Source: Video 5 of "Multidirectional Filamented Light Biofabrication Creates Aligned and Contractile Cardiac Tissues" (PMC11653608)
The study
The authors use filamented light, which forms microfilaments and microchannels in a cell-laden hydrogel, to print cardiac tissues. They vary the direction(s) of light projection and examine cell arrangement and contraction.

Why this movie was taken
It is the optical flow analysis of a tissue printed with light from one direction; a companion movie analyses a two-layer tissue printed with light at 90°. The tissue should be human iPSC-derived cardiomyocytes in GelMA/Matrigel (45 million cells per mL). One greyscale microscopy panel, no fluorescent marker. Overlaid arrows show pixel-wise velocity between frames (Farneback algorithm): colour gives direction (hue wheel), size and opacity scale with magnitude. Arrow length is enlarged 25-fold and only about 1% of pixels are sampled. Axes carry numbers without units, probably pixels; no scale bar or clock. Videos were recorded at 30 fps, but the playback rate, tissue age and whether this tissue was electrically paced are not stated. The frames carry no label separating this movie from its companion.

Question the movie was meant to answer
How does the tissue move over time, in which directions, and how is the motion distributed across it?

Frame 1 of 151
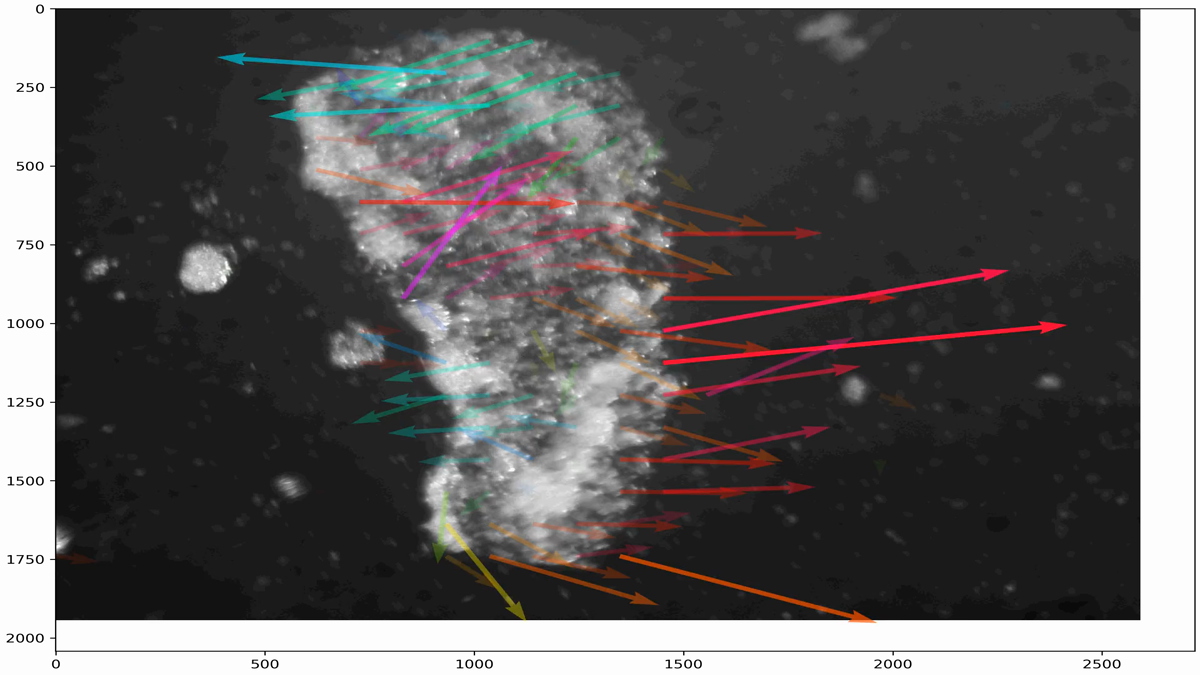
The tissue is a small block of human iPSC-derived cardiomyocytes packed into a soft GelMA/Matrigel gel. Filamented light projected from one direction should have left microfilaments and microchannels running along the beam, a template along which cells can elongate. In cardiomyocytes generally, an action potential admits calcium, the sarcomeres shorten, and calcium reuptake lets the cell relax; gap junctions pass excitation on, so a well-coupled tissue beats together. Here only the resulting displacement is measured, not voltage or calcium. The experiment asks whether these cells pull as one unit, and along which axis.

The tissue is already moving, but not as a rigid body. Its broad end shifts toward the flank nearer the round loose clump, while the region just below moves the opposite way. In the narrower half the two flanks move apart, most strongly on the far side, and the narrow end moves mostly toward that side. The loose clumps farther away carry almost no arrows, so stage drift is an unlikely cause. The widening could be relaxation, or sideways bulging as the tissue shortens lengthwise; one velocity field cannot separate these. The dense, bright patches are probably compacted cells, and neither the light axis nor cell alignment can be read here.

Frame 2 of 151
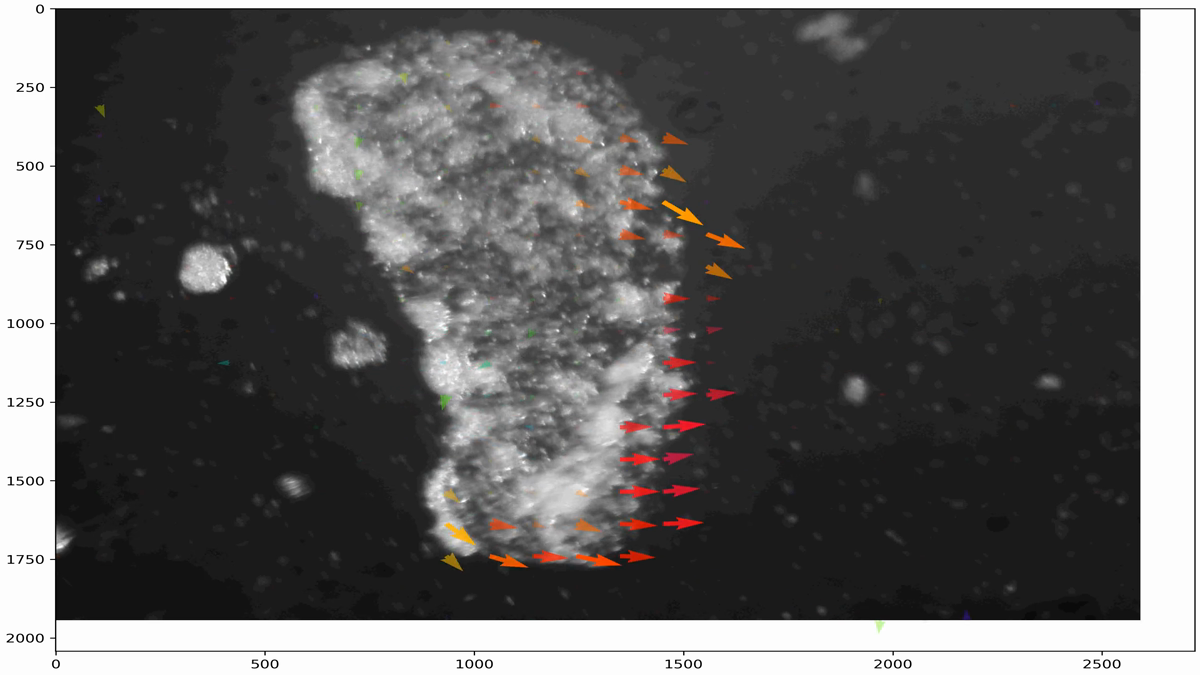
The tissue passes from the end of a pull in its broad end into recoil of its narrow half. Between these two frames the near shoulder moves inward while the crown moves toward the near side, narrowing the broad end by a further 3% or so. Over the same step the middle widens by about 5% of its width as its flanks separate, and the narrow end swings outward. The shoulder pull has then gone, but the far flank and narrow end still drift toward the far side. Their direction has not reversed, so they probably belong to the same recoil.

Cells are displaced so far across this one step that it probably covers several frames' worth of motion; the sharp drop in arrow length is therefore not a sharp braking of the tissue. Interior cells without arrows may simply be moving more slowly than the margin. Slower recoil through viscoelastic gel, or different times of activation, could set that contrast. Arrows just outside the tissue probably reflect smoothing by the algorithm. Whether the narrow half is close to full relaxation needs the next phase.

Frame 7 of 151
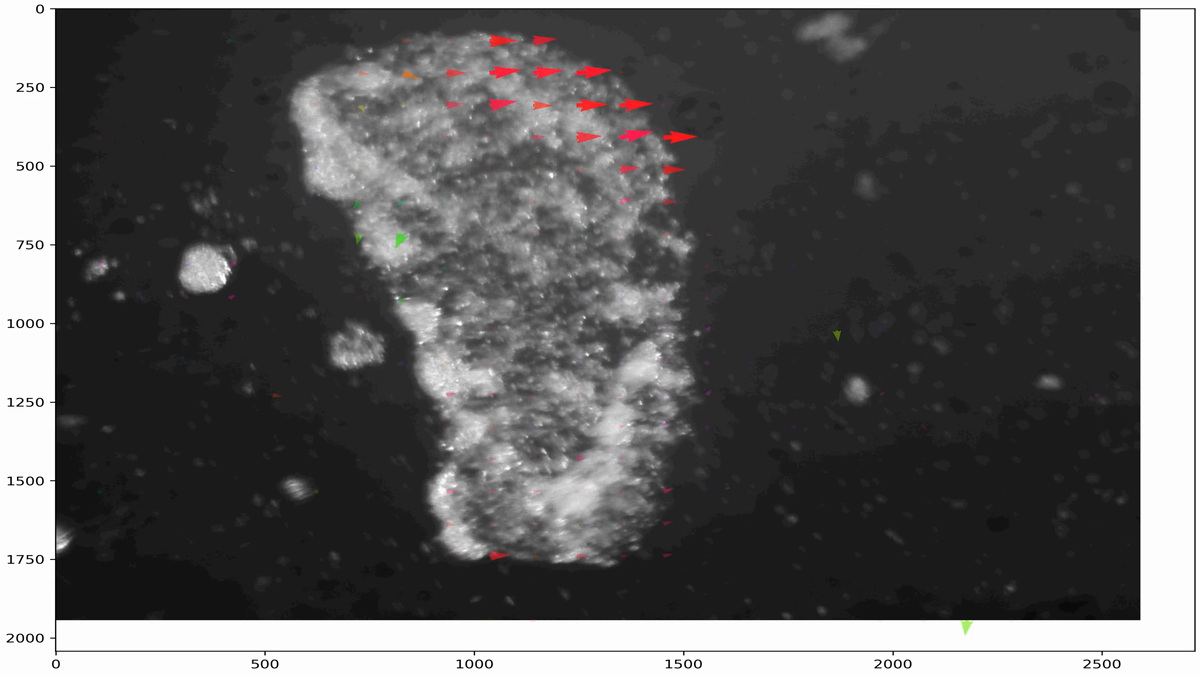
The tissue is relaxing region by region. The narrow half keeps spreading until about frame 5: its far flank and end move outward while cells along the near flank return the other way, steadily rather than in a pause and restart. The width of the middle then stops changing, although near-side cells are still creeping back. The narrow end's drift tilts slightly away from the broad end, but the tissue's length barely changes, so the spreading is crosswise recoil rather than bulging from lengthwise shortening.

Meanwhile the crown and far shoulder of the broad end move toward the far side, opposite to the crown's first shift, while the near shoulder returns outward. The broad end thus regains most of the width it had lost and becomes the main moving region. Its later return could be elastic recoil of gel and cells there, or later relaxation caused by delayed excitation. Uneven cell packing or attachment could also set different recoil speeds. No coordinated inward stroke has appeared, so this is probably still the slow end of one beat.

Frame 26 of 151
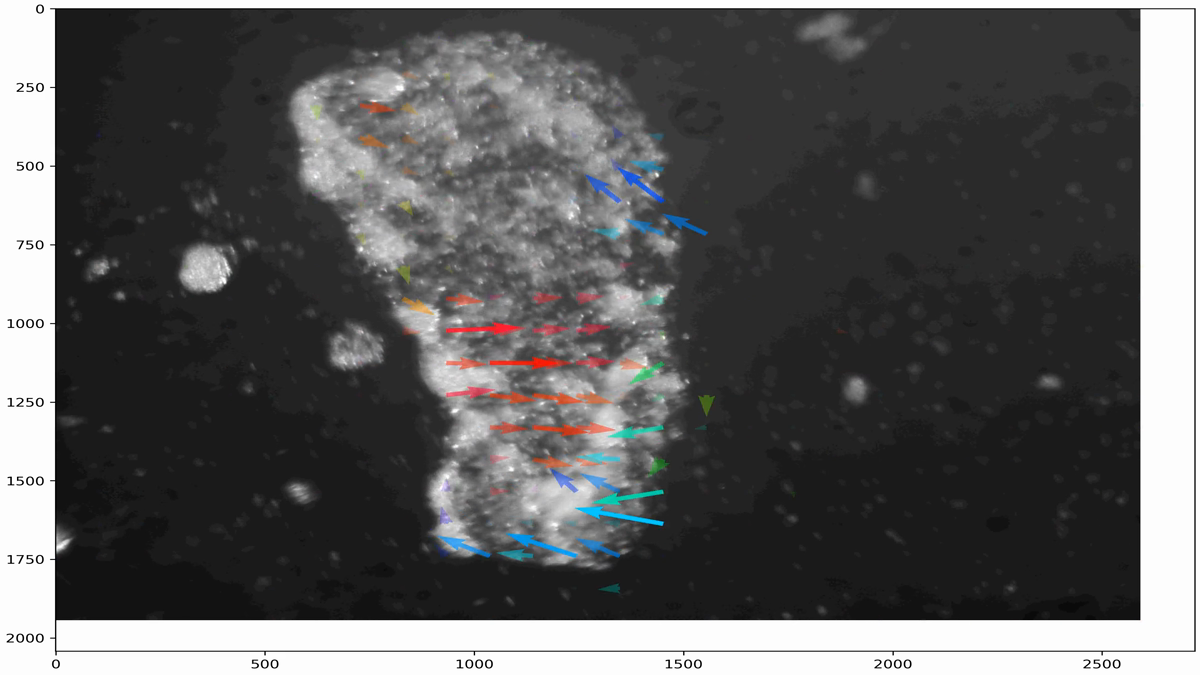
The tissue has settled, gone through a quiet diastole and is now contracting. First the whole middle eases back toward the near side, both flanks together, as if the previous recoil had carried it too far. About twelve frames of near-stillness follow.

The stroke then appears abruptly at frame 25. Cells on the near side of the narrow half move across toward the far flank, which comes the other way, narrowing the middle by about 8% within two frames; the narrow end swings toward the near side. The earlier spreading was therefore most likely relaxation. The broad end is engaged too: its far shoulder pulls obliquely inward and cells near the near side of the crown move to meet it. Only the deep broad interior and the near shoulder stay almost still; they may be activated later, contract weakly, or be held by balanced tension.

Calcium release and sarcomere shortening probably began nearly together in many cells, through gap-junction coupling or pacing, although excitation was not measured. Shortening is mainly crosswise, which would fit force along crosswise filaments, but the tapered shape or attachments could also steer it.

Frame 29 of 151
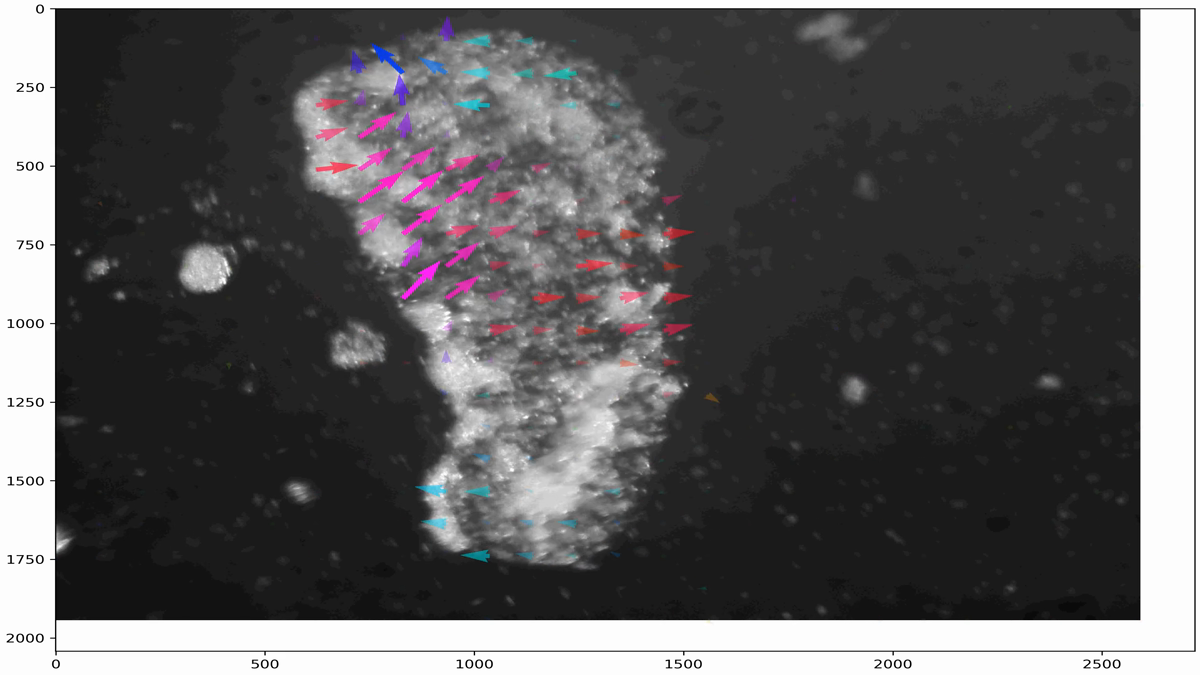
The contraction is passing to the near shoulder, the last region to join. In the narrow half the near flank's inward pull fades first, while the far flank and narrow end keep swinging toward the near side, tilting slightly toward the broad end, before almost stopping. Meanwhile the near shoulder starts an oblique inward pull that strengthens and spreads. Excitation may have reached those cells later, or they may build force more slowly; being dragged by contracting neighbours could also produce the delay.

By frame 29 the middle has narrowed by about one-sixth, whereas the length from crown to narrow end has not shortened and may have grown by under 1%. Crosswise narrowing is therefore the main deformation. The crown first moves away from the narrow end, then partly toward the near side, and the near margin slides toward the broad end, so bending and shear are superimposed on it. Finally, the far flank at mid-length reverses outward, in line with the near shoulder's pull. It may be pushed across by that pull or already be relaxing.

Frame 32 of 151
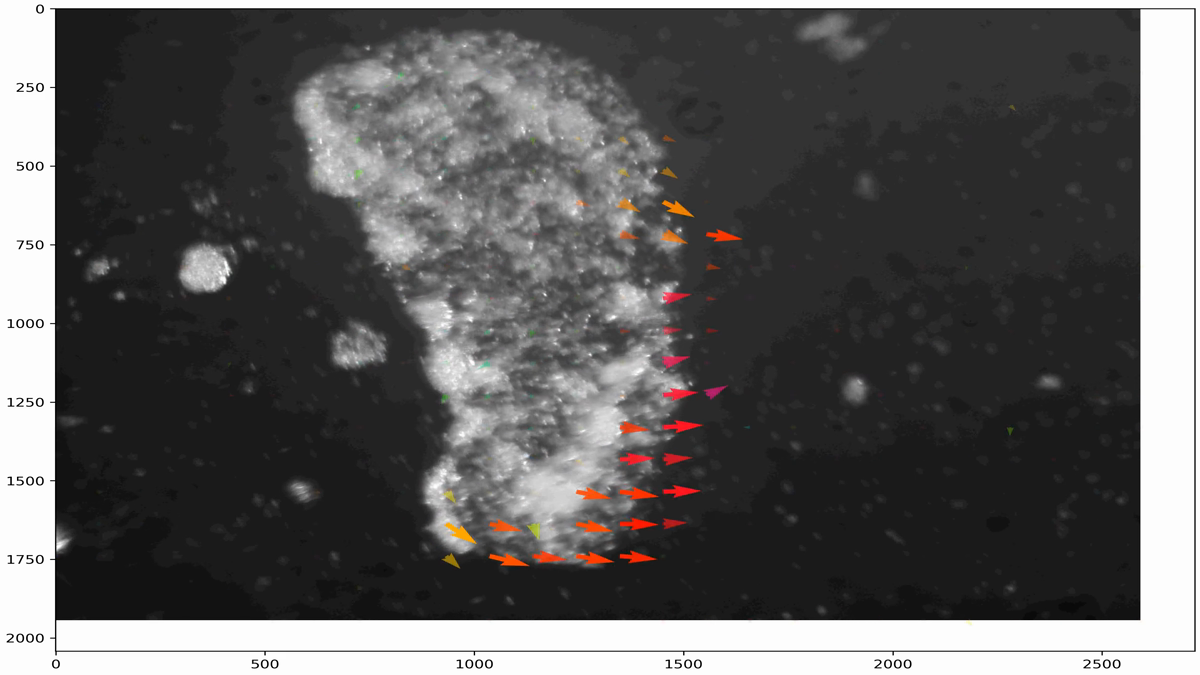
The tissue is passing from contraction into relaxation, led by its far flank and narrow end. The near shoulder's oblique pull collapses within a frame step, and the crown's drift toward the near side fades more slowly. The narrow end reverses and swings back toward the far side, tilting away from the broad end, while the far flank moves outward along most of its length. This sustained outward motion after the pull has gone favours relaxation over the pushing I considered earlier.

Calcium reuptake is probably letting cross-bridges detach, so that stretched gel and neighbouring cells recoil. The broad interior and near shoulder are almost still; with no return stroke there yet, those cells may be holding tension or relaxing later. The near flank does not spread outward as it did in the first relaxation, so the recoil is lopsided, like a lever swinging from a steadier broad end. Firmer attachment there could explain this, but is not visible.

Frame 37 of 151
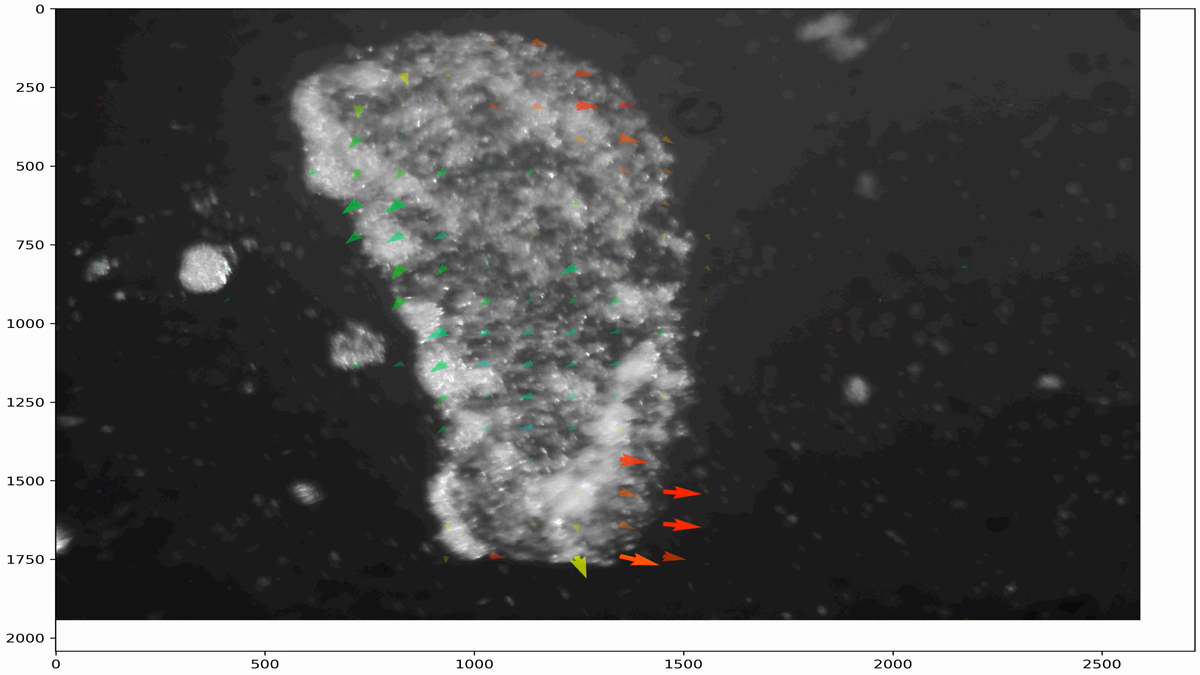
Relaxation is spreading from the far flank and narrow end into the rest of the tissue. Cells along the near flank at mid-length now move outward, fastest early in this interval and then more slowly, so the lopsided, lever-like recoil I described was only the first stage of a wider release. The crown and far shoulder then move toward the far side and fade, while the near margin below the shoulder starts a weak outward return, tilted toward the narrow end. That return supports later relaxation there.

The flanks are separating as they did in the first relaxation, and the crown's late movement toward the far side has recurred. The repeat suggests a built-in mechanical or activation pattern rather than random motion. Regional differences in calcium decline or gel recoil could both stagger the release. The narrow end's far corner is still moving as its near corner settles, so recoil is incomplete. Mostly crosswise widening fits crosswise force, but cannot establish cell alignment.

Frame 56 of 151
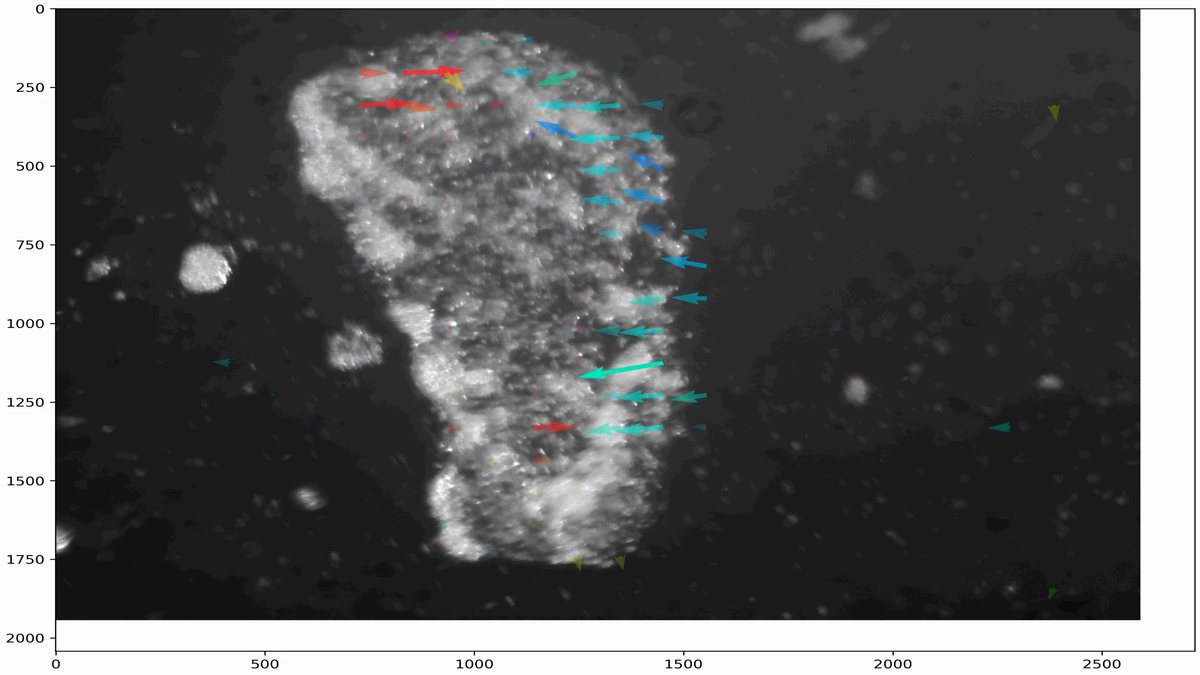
The tissue has finished relaxing, rested, and begun a new contraction. At first the near shoulder and near side of the crown return obliquely, outward and toward the narrow end, the last large part of the recoil. As that fades, the middle eases weakly back toward the near side, far flank included, while the narrow end stops, as if the gel slightly overshot and settled. The tissue then stays almost still for about a dozen frames before the far flank pulls inward together from shoulder to mid-length.

The near part of the crown moves oppositely, toward the far shoulder, so cells on both sides of the broad end converge, as they did when the last stroke began. The near flank, near shoulder and narrow end are quiet, probably because this is the first moment of the stroke.

This stroke follows the last by 31 frames, roughly one second if playback matches recording, which fits regular pacing or a steady spontaneous rhythm. Pull is mainly crosswise, probably reflecting synchronous calcium release in coupled cells, although neither was measured.

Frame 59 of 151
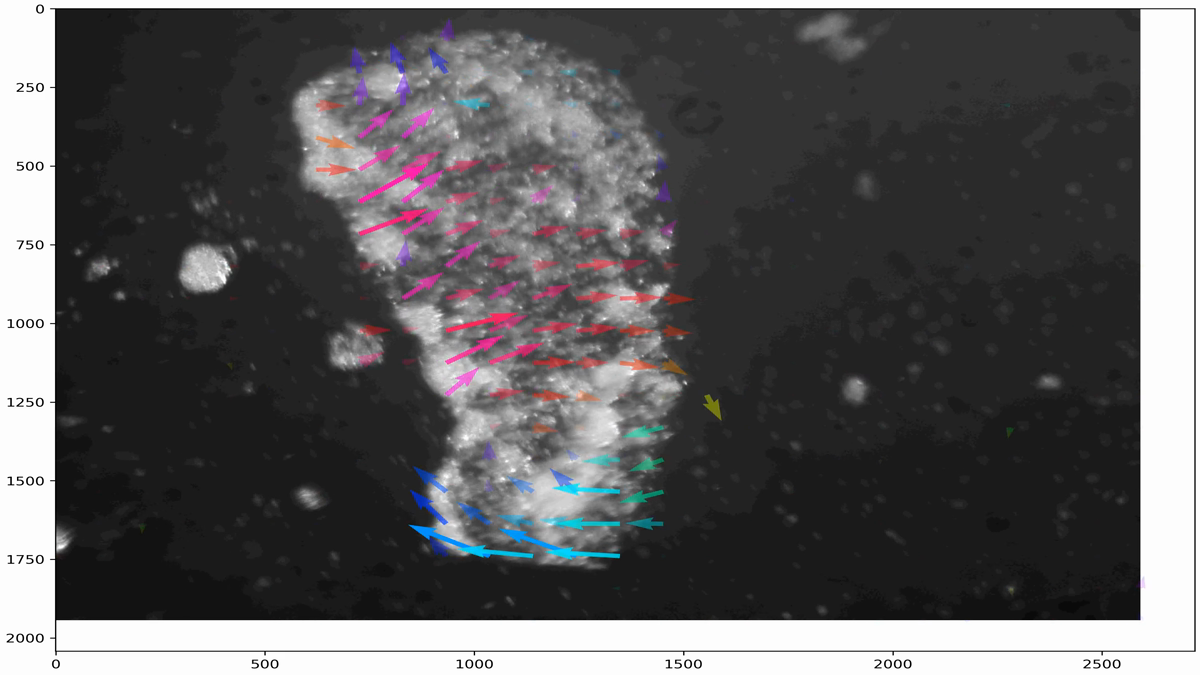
The tissue's contraction is building in stages, and its two ends are being pulled in opposite directions. The far flank starts. The interior of the narrow half then moves toward the far side, so the near flank was quiet earlier only because the stroke had just begun. Next the narrow end swings toward the near side, and last the near shoulder pulls obliquely inward as the far shoulder stops.

This order resembles the previous beat, so it is probably set by stable differences in cell density, attachment or activation. Within the broad end the far shoulder and crown join early and only the near shoulder is late. Slow conduction or slow force build-up there could explain the delay, as could dragging by neighbours.

At mid-length the far flank is carried outward while the near-side pull is strong, which favours pushing over relaxation at this stage. Motion weakens from near to far flank, so the middle is narrowing as it shifts, by about 13% so far, while the opposite swing of the narrow end suggests bending or shear.

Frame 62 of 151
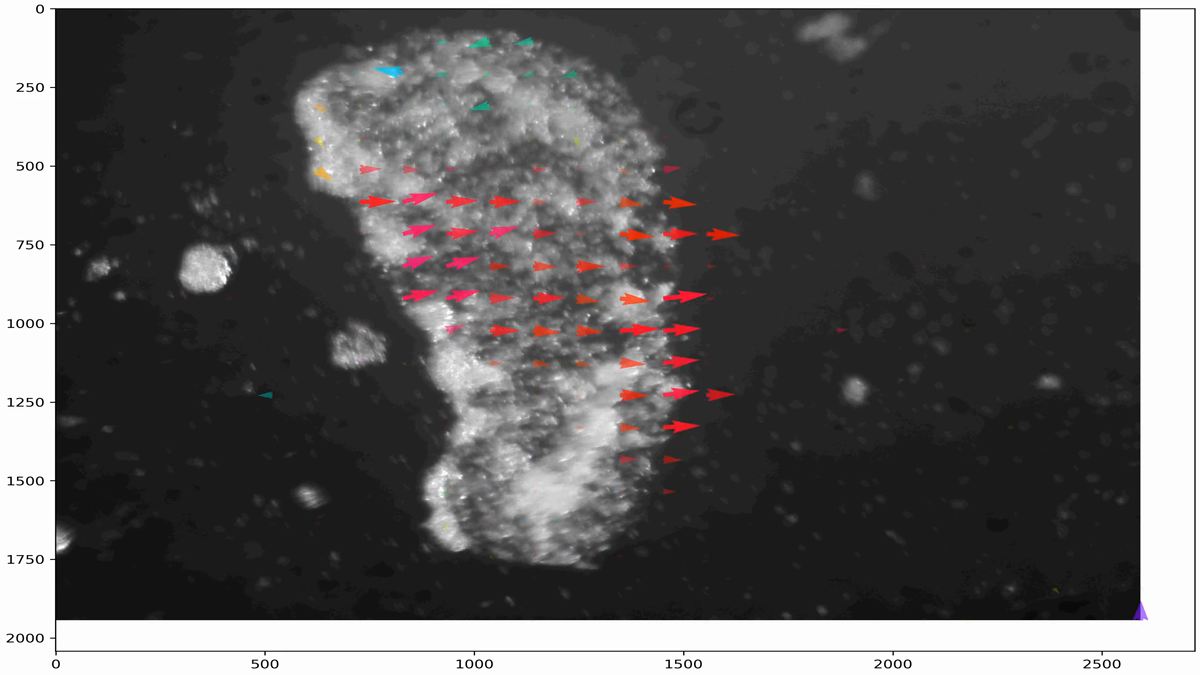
The tissue is reaching the end of its contraction and beginning to hand over to relaxation. The crown first moves toward the near side, as does the fading narrow end, while the middle is still carried toward the far side, so the tissue bows as well as narrows. Stronger lengthwise shortening of near-side cells could produce this bow, as could uneven attachment.

The near shoulder's oblique pull then collapses and the crown nearly stops, probably because active force there is now balanced by stretched gel and neighbouring cells. The narrow end has stopped but not yet reversed.

The middle now moves almost uniformly toward the far side, slightly faster at the far margin, so it is shifting rather than narrowing. Outward motion along the far flank lengthens and strengthens as the near-side pull weakens, so pushing alone no longer explains it; relaxation is probably starting there, as in the last beat.

